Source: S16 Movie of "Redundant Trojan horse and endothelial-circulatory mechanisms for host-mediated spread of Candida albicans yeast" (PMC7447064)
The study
The authors inject fluorescent C. albicans into the yolk sac of living, anaesthetised zebrafish larvae and film host cells and fungus by confocal microscopy, testing what neutrophils, macrophages and blood flow contribute to fungal spread.

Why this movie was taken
It belongs to the experiments with wild-type C. albicans (Caf2-iRFP), which makes both yeast and filaments, for comparison with a yeast-locked strain. The larva is Rac2-D57N/Tg(tnfα:GFP): its neutrophils are red (mCherry) and functionally impaired; green reports tnfα transcription. It received control liposomes, so macrophages were not ablated; macrophages carry no marker of their own. Fungus is far-red, apparently shown in cyan (colours inferred from the genotype). The yolk can show background autofluorescence. Top: fluorescence; bottom: the same field with transmitted light. Filmed between 32 and 40 h post infection; the printed clock runs from 56 s to 7 h 45 min 47 s over 200 frames, about 2.3 min apart. Scale bar length is not stated.

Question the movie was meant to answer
Where and when is the tnfα reporter seen during wild-type infection, and how do reporter-positive cells and impaired neutrophils behave relative to the fungus?

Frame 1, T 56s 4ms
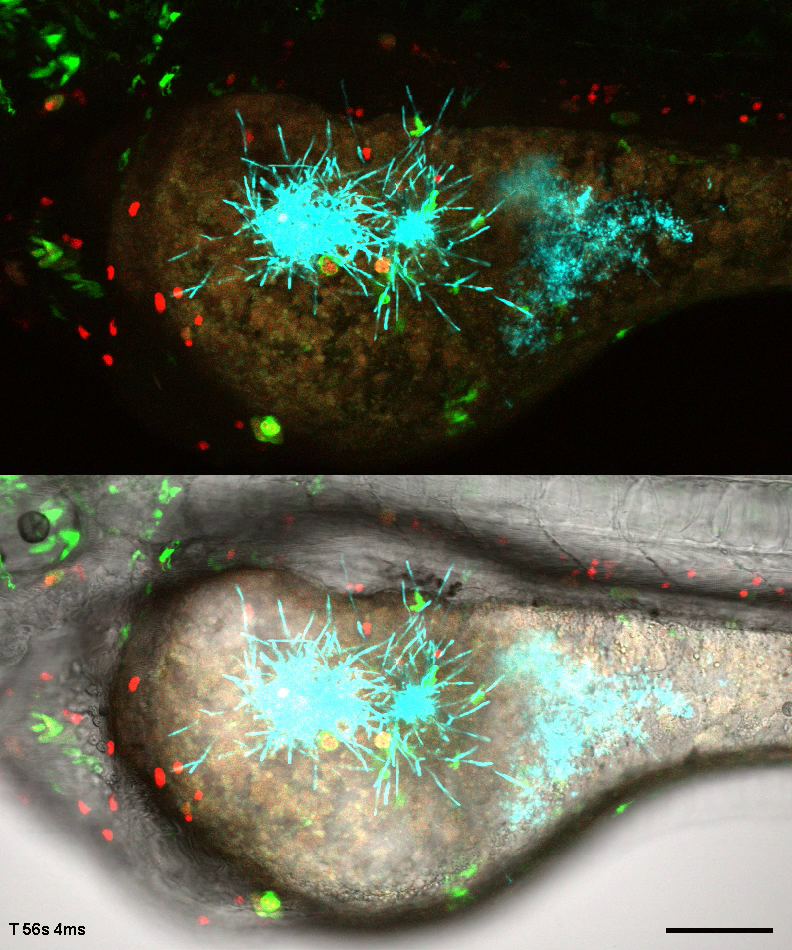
The system is a wild-type Candida infection in a zebrafish larva's yolk sac, a lipid-rich store bounded by a thin cellular layer, with the head to the left and the trunk above. Normally, macrophages engulf yeast, and neutrophils crawl in to attack filaments too long to swallow. Here dominant-negative Rac2 impairs neutrophil migration, while macrophages remain, so the movie asks which cells switch on tnfα and whether they contain the fungus.

By this late stage the fungus is well established. Two dense colonies send hyphae outward, some past the dorsal yolk margin, and a granular fungal patch without clear filaments lies toward the yolk extension; it may be yeast-rich or deeper fungus.

The tnfα response is local around the fungus: reporter-positive cells lie along hyphae, mainly around the posterior colony. Some are irregular in shape and are probably macrophages, though nothing marks them as such. Bright reporter cells in the head and ventral yolk edge show that expression is not confined to fungal contact. Most neutrophils are compact and scattered along the anterior yolk border and trunk, with only a few beside hyphae, consistent with poor recruitment. Two round cells beneath the colonies carry both signals, from co-expression, overlap or autofluorescence.

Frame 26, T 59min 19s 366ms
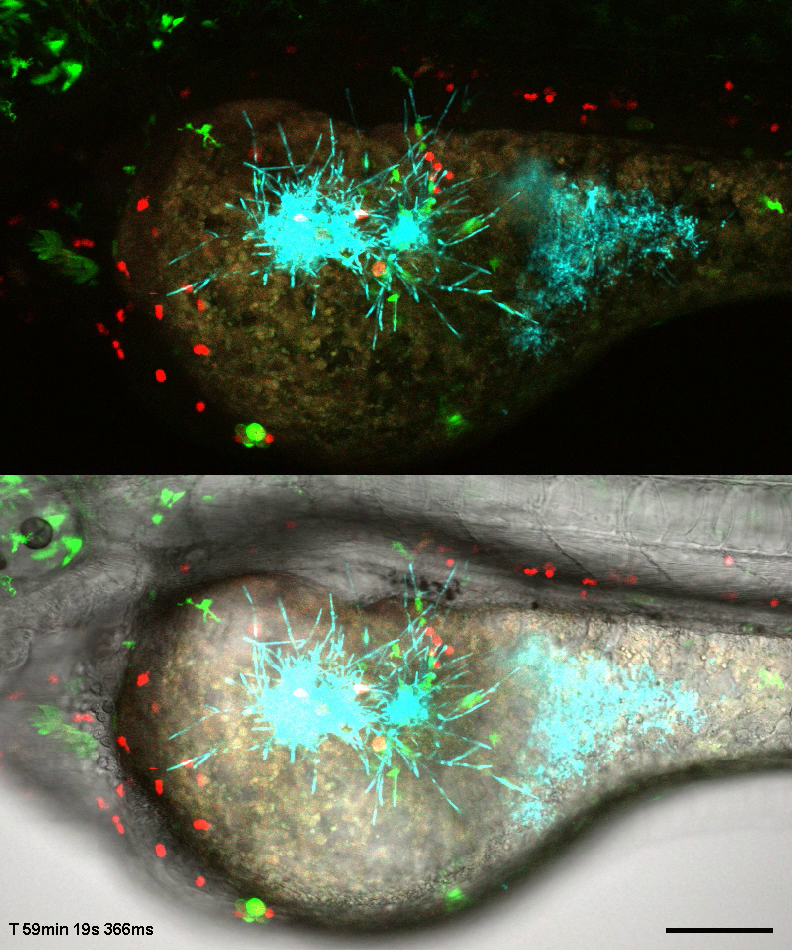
Reporter-positive cells patrol actively, while many Rac2-impaired neutrophils are carried past the fungus rather than closing on it. One tnfα-expressing cell left the tissue behind the head, reached the anterodorsal yolk edge within about 20 min, stretched along it, then stayed there with branched processes. It was already bright before arriving, so hyphal contact during this interval did not switch it on; its shape and crawling suggest a macrophage. Around the posterior colony, other reporter cells shift among persistent hyphae, and another enters along the yolk extension.

Neutrophils over the trunk hold new positions almost every 2.3 min, so most are probably travelling in blood. Those on the anterior yolk border are mostly steadier. Four or five rounded neutrophils lie among the dorsal hyphae of the posterior colony in this frame, but only one or two were there 2 min earlier, so most have probably been delivered by flow. One neutrophil lodged between the colonies and another on the dorsal hyphae have held their places for the last few minutes.

One dual-signal round cell seems to have shifted into the anterior colony, favouring a mobile cell over fixed yolk autofluorescence. Hyphae extend little, and the colonies' fungal signal has dimmed slightly.

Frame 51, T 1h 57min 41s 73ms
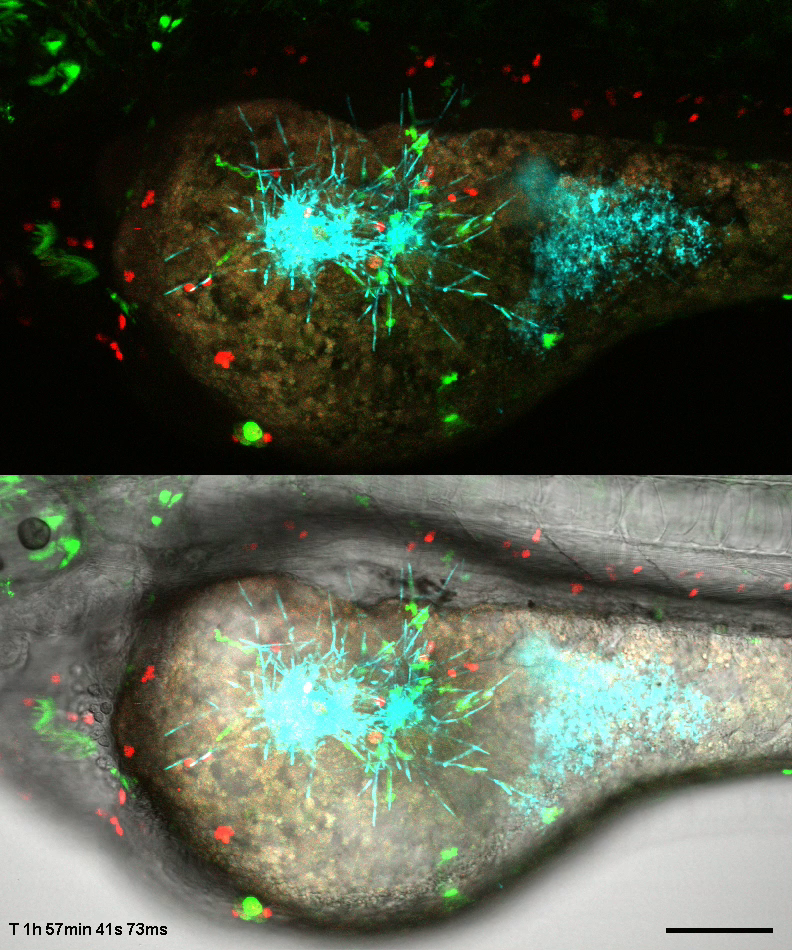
The tnfα-expressing cells are now converging on the hyphae, and most seem to arrive already bright. One crawled in from the yolk extension, crossing the granular fungal patch without stopping, and now sits at the tip of a posterior-colony hypha. A second travels forward along the ventral yolk, and others collect on the dorsal hyphae of the posterior colony. The branched cell at the anterodorsal edge has resumed moving, stretching toward the anterior colony. Such directed travel fits macrophage chemotaxis, though local induction could also add to the dorsal group.

Some impaired neutrophils cling while others pass by. Two stay attached along an anterior hypha, others hold a tight cluster on the anteroventral yolk, away from visible fungus, and single cells stay between the colonies and on the dorsal hyphae. The rest of the dorsal group was gone by the next image, about 2 min later. Streaked neutrophils over the trunk show that blood is moving, so those cells were probably swept past rather than recruited.

The hyphae neither lengthen nor shrink clearly, but both colonies are fading: the posterior core has lost about half its signal since the start, before reporter cells cover it. Bleaching, a depth change or fungal damage could explain this.

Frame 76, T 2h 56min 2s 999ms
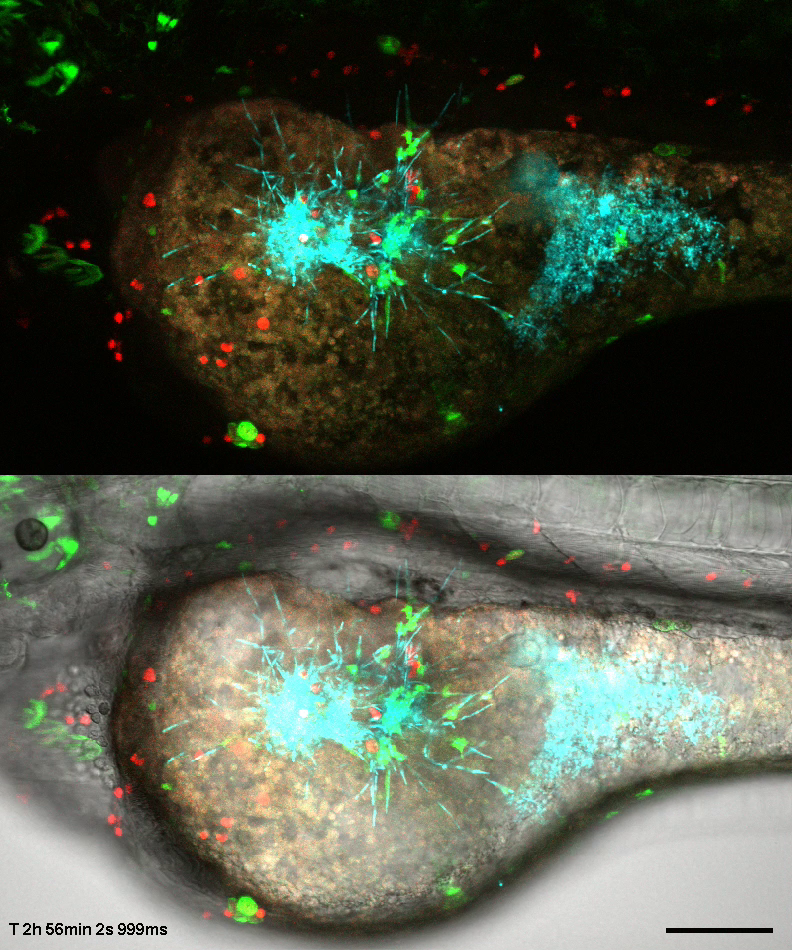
The tnfα-expressing cells now press from the hyphal tips into the colonies. The cell that had stopped at a posterior-colony hyphal tip crawled inward along the filaments. The ventral-yolk cell left within about 10 min for the same colony and probably joined the ventral cluster. The anterodorsal cell reached the anterior colony's hyphae, then rounded up at its dense edge and is no longer distinct there. Such stepwise approach fits macrophages following fungal or host cues. Another reporter cell crawled from the yolk extension into the granular patch; weak reporter cells over the trunk may be newly induced or moving into focus.

The anteroventral neutrophil cluster loosened, and one member crossed the yolk to the anterior colony within about 20 min, then stayed inside it for the rest of the interval. Impaired Rac2 therefore still allows a directed approach and lasting contact, at least in one cell. By contrast, a row near the posterior colony's dorsal hyphae lasted a single image and was replaced by differently placed cells, as expected of neutrophils carried in blood; a neutrophil already attached there did not move.

The anterior core has now lost more than a third of its fungal signal and the posterior core about two-thirds. Isolated anterior hyphae with few reporter cells fade too, so host contact alone does not explain it.

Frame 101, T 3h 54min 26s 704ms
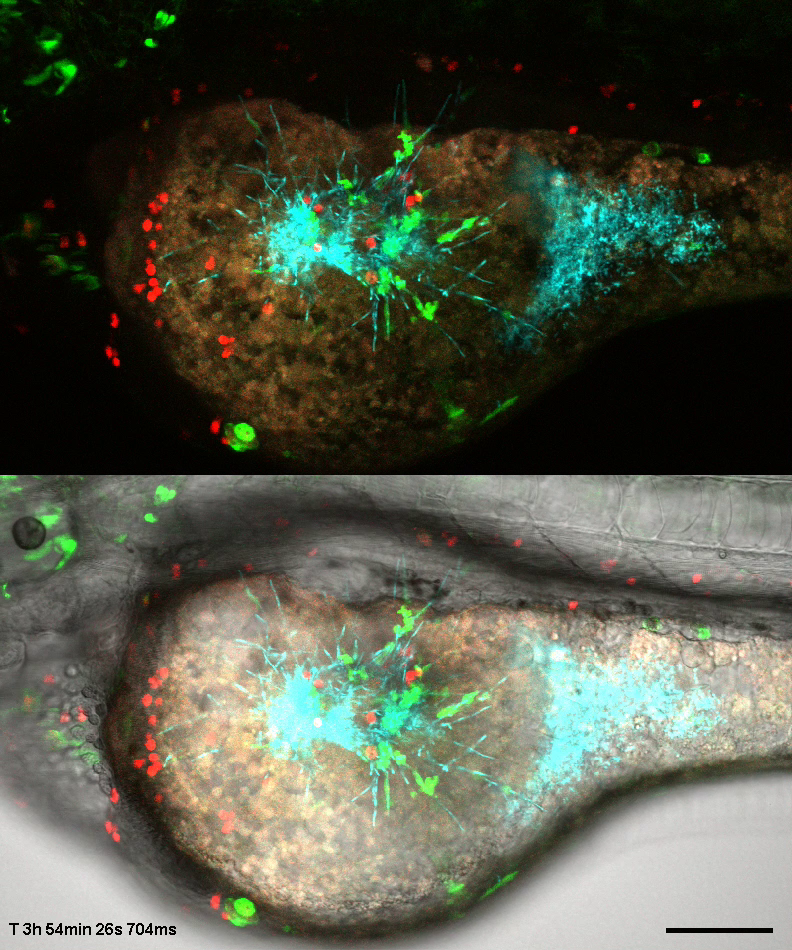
The tnfα-expressing cells gather on both colonies rather than staying with the granular patch. One crawled forward through the patch, left its anterior edge after about 30 min and reached the posterior colony's ventral hyphae; a second probably joined it from the ventral yolk. They now spread along the filaments, as macrophages might if hyphae or already attached cells were the stronger attractant. At the anterior border, a round cell with both signals moved ventrally and vanished; minutes later a bright reporter cell appeared nearby, reached an anterior hypha and travelled inward along it to the dense colony within about 15 min. Its disappearance there is probably entry, since reporter signal then lies inside the colony.

The Rac2-impaired neutrophils abruptly form a row along the anterior yolk border. Rows like it came and went between images 2.3 min apart over the last 10 min, while neutrophils on the yolk and outside it stayed put. Streaked neutrophils over the trunk show flow, so the row is probably blood-borne cells crossing the yolk, perhaps in the common cardinal vein. Meanwhile about six neutrophils now sit in the colony region, more than twice the early number, and most hold their places.

The anterior core has lost about half its fungal signal, but the hyphae remain.

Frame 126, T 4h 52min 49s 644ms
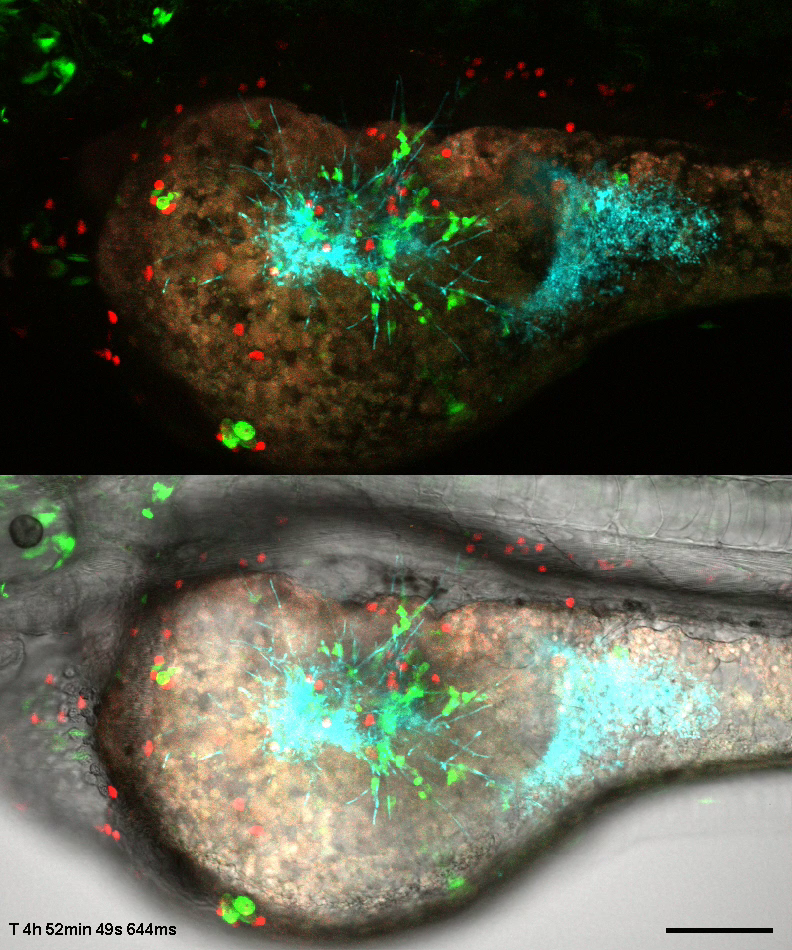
The tnfα-expressing cells and the impaired neutrophils are now gathering on each other as well as on the fungus. A rounded reporter cell appeared at the anterodorsal yolk edge, already bright, and moved down the anterior border as neutrophils collected around it; the resulting mixed cluster lies away from the dense colonies. It resembles the ventral yolk group, where neutrophils still touch large reporter cells. Such cells may release neutrophil attractants or simply be sticky; unseen fungus could also be the focus.

The anterior neutrophil row had mostly cleared by the next image, and later rows were equally brief, consistent with transit in flow. One neutrophil crept steadily to the anterior colony's ventral edge over about 50 min, so impaired Rac2 permits slow approach. More now sit near the posterior colony's dorsal hyphae, and nearly nine in ten neutrophils in the colony region keep their place from one image to the next.

Reporter cells keep arriving. One moved forward along the dorsal yolk extension into the granular patch, and a ventral-yolk cell stretched toward the posterior colony and probably joined its hyphae. Several cells there have rounded up. The hyphae remain in outline, but the posterior colony's core has faded to a faint haze, whether from damage, depth or bleaching.

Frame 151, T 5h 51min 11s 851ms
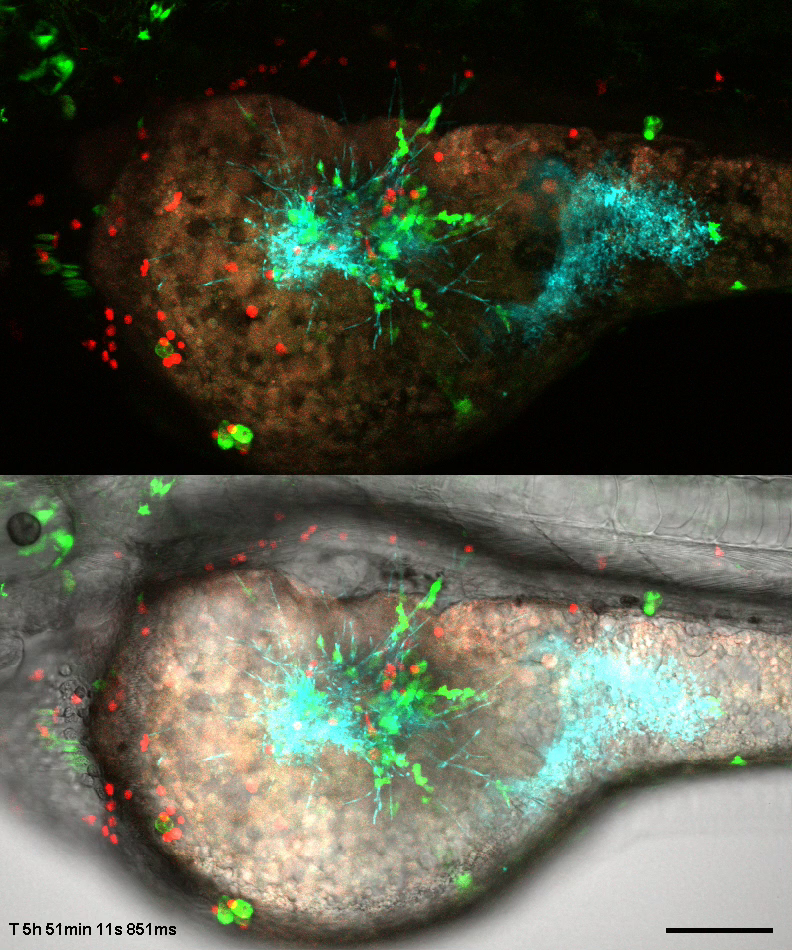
The tnfα-expressing cells that share one entry point now behave in two different ways. After a second rounded reporter cell appeared at the anterodorsal yolk edge, one bright cell left the border, crossed the yolk and reached the anterior colony's dense edge in about 30 min, consistent with macrophage chemotaxis. A dimmer, rounded cell instead moved ventrally along the border with neutrophils clustered beside it. That persistent pairing favours a cell-to-cell attraction or adhesion over a fixed fungal focus, though shared transport remains possible.

Other reporter cells travelled along the trunk by two modes. A large, smooth cell advanced tailward in uneven jumps and stopped above the granular patch, probably carried or rolled by flow. A branched cell crawled down from the trunk to the posterior colony's dorsal hyphae and stretched along them. A further cell reached the patch's rear edge from the yolk extension.

Neutrophils again lined the anterior border only briefly. In the colony region, however, eight or nine now remain, most of them at the posterior colony's dorsal hyphae and the anterior colony's edge, so slow accumulation continues despite impaired Rac2. The anterior colony keeps a bright, smaller core, while the posterior one is mainly a faint haze with dorsal and ventral hyphae around it.

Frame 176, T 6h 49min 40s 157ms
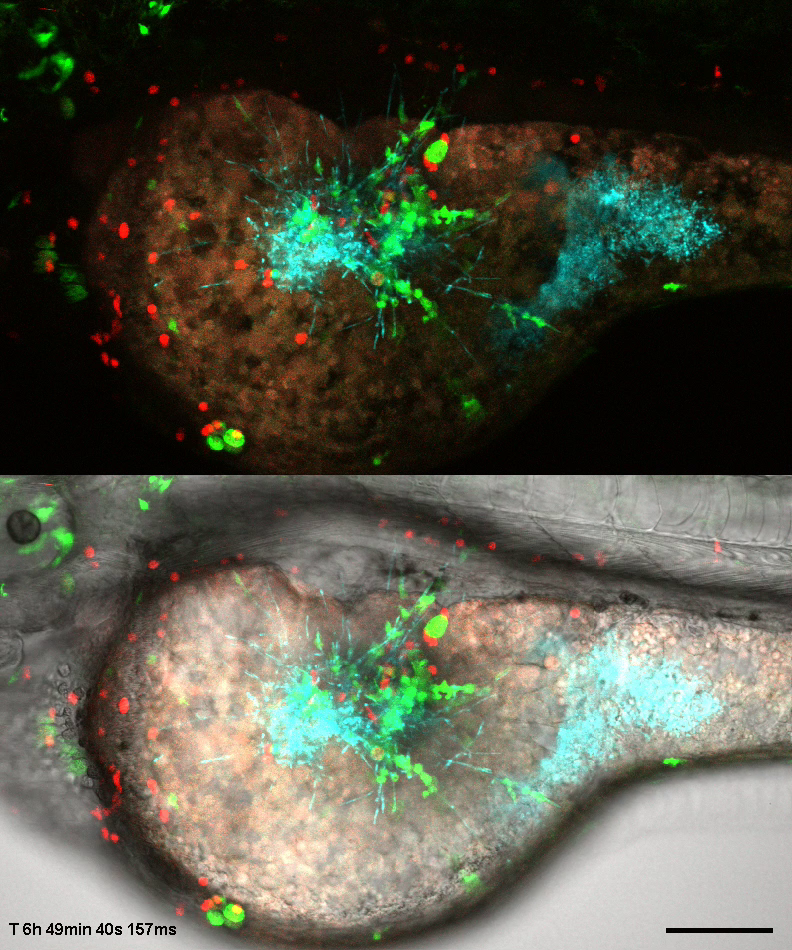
The tnfα-expressing cells continue to favour hyphae over the granular patch. The cell at the patch's rear edge turned onto the ventral yolk-extension margin. Another ahead of it probably supplied the cell now stretched along a posterior-colony hyphal tip, consistent with a macrophage aligning on a filament.

The rounded reporter cell above the patch enlarged or spread, then vanished; in the very next image, less than 2.5 min later, a similarly large cell lay at the posterior colony's dorsal hyphae. It is probably the same cell, and so fast a move headward across the yolk points to transport by flow rather than crawling. Neutrophils then collected against it, as at the ventral cluster, supporting cell-to-cell attraction or adhesion. The dimmer anterior cell descended with its neutrophils to that cluster and lost its separate identity, probably joining it.

One Rac2-impaired neutrophil crept slowly to the anterior colony's ventral edge. A row along the trunk came and largely went within about 10 min; a streaked neutrophil there earlier in the interval supports vascular transit. Fungal signal in the anterior colony has stopped falling and its hyphae remain, while the posterior core stays faint beneath spreading reporter cells, so no further loss is evident.

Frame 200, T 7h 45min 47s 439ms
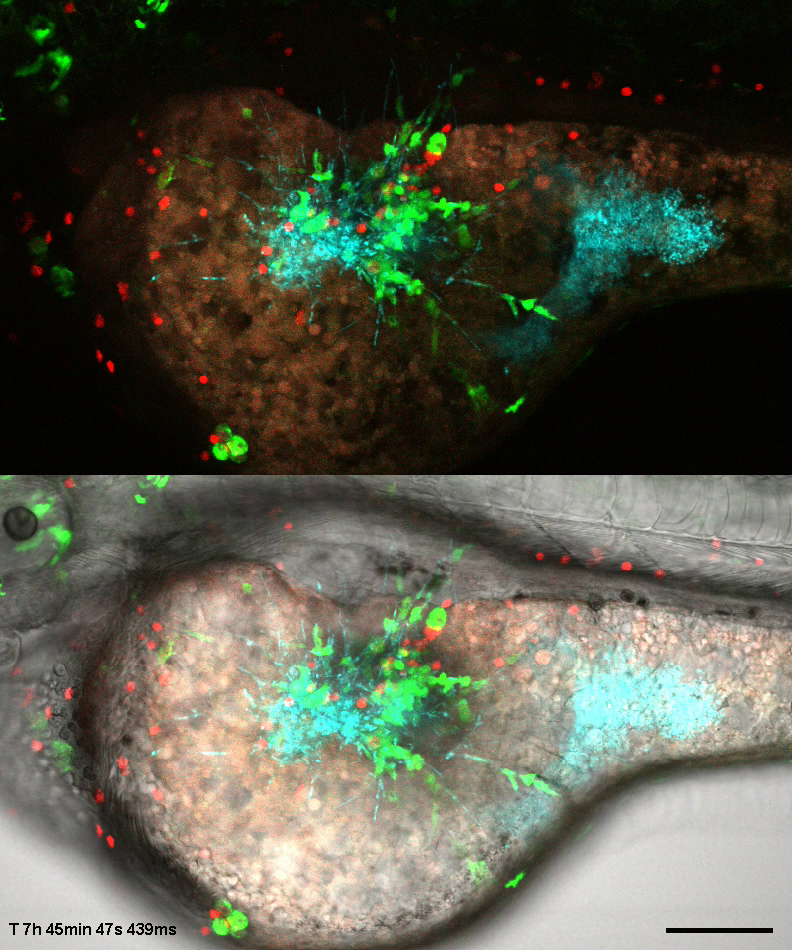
The tnfα-expressing cells are still bypassing the granular patch to reach hyphae, now from both sides of the yolk. The cell at the ventral yolk-extension margin crawled forward, crossed the patch and elongated, then joined the cell already aligned on a posterior-colony hyphal tip. Another crossed from the anterior yolk, passed beneath the anterior colony and reached the posterior colony's ventral hyphae within about 30 min, where it probably merged with attached cells. Such converging paths strengthen the case for chemotaxis, probably by macrophages. Reporter signal also expands in the anterior colony, from new arrivals, induction in resident cells or both.

The Rac2-impaired neutrophils remain clustered against the large dorsal reporter cell. About ten now sit in the colony region, including several on the anterior colony's edge, three to four times the early number, so a slow build-up on the fungus continues. By contrast, a dozen or so massed on the anteroventral border in a single image and were gone in the next, as blood-borne cells would be.

The anterior core still holds a little under half its starting fungal signal and the posterior core about a quarter, both nearly unchanged in this interval. The remaining hyphae look thinner and more broken, but no killing is reported directly.

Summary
Tnfα-expressing host cells accumulate on Candida filaments while the colonies' fungal signal fades by half or more. At 56 s, two hyphal colonies and a granular patch are established, with a few reporter cells, mainly at the posterior colony. By 1 h 58 min, already bright cells converge along hyphae, some after crossing the patch; their crawling and branching suggest macrophages. They spread over the posterior colony by 3 h 54 min and then over the anterior colony's dense edge, and reporter area on the yolk rises more than fourfold by the end. Rac2-impaired neutrophils behave in two ways. Many pass in blood, seen as streaks and as rows replaced between images 2.3 min apart. Others slowly build up in the colony region, from about 3 to about 10, and most of these stay. Hyphae do not clearly lengthen. The posterior core loses about three-quarters of its signal and the anterior core over half, mostly before 4 to 5 h, when little of either is covered by reporter cells, so overlying cells are not the cause. Isolated hyphae dim too. Bleaching, depth or fungal damage remain possible, so killing is not established.

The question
The movie answers this partly. tnfα reporter is present from the first frame (56 s), both beside hyphae and away from fungus in the head and ventral yolk, so its onset is missed. It then builds around the hyphae, at least partly because bright cells arrive; local induction may contribute. Most impaired neutrophils stay at the yolk border, trunk or in circulation, but some crawl to the fungus, one within about 20 min near 2 h 30 min, and remain. In the companion movie of a macrophage-depleted larva with the same fungus (S17), reporter stays low, which supports a macrophage source; its displayed fungal area also shrinks, so dimming need not depend on macrophages. Reporter builds up around yeast-locked fungus too (S10), so filaments are not required. Each comparison is one larva with its own display settings. Uptake is not resolved, and without Rac2-normal larvae the effect of impaired Rac2 cannot be assigned.

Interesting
1. Reporter cells repeatedly crossed the granular patch and settled on hyphae. Filaments, or cells already attached, may attract or hold them more strongly, or the patch may lie too deep to reach. The pattern is fairly clear, its cause uncertain. Depth-resolved tracking alongside yeast-locked fungus and a macrophage marker would test this.

2. Neutrophils clustered against large, rounded reporter cells, at the ventral yolk from the first minutes onward and at the posterior colony's dorsal hyphae late. The late cell moved from above the patch to that colony in under 2.5 min, so flow probably delivered it. These cells may release attractants, be sticky or dying, or contain hidden fungus. The association is moderately certain. Death dyes, high-resolution fungal imaging, chemokine-receptor blockade and Rac2-normal neutrophils would separate these explanations.

3. Fungal signal fell unevenly: the posterior core most, the anterior core less, then both levelled off, while the granular patch stayed bright but lost its anterior part and compacted toward the yolk extension. Simple bleaching fits this poorly, although the patch may be replenished by growth and its brightest points are saturated. Yolk movement, depth change or host damage could contribute; confidence is low. Whole-depth volumes, inert beads in the yolk, an uninfected bleaching standard and a fungal viability reporter would distinguish them.

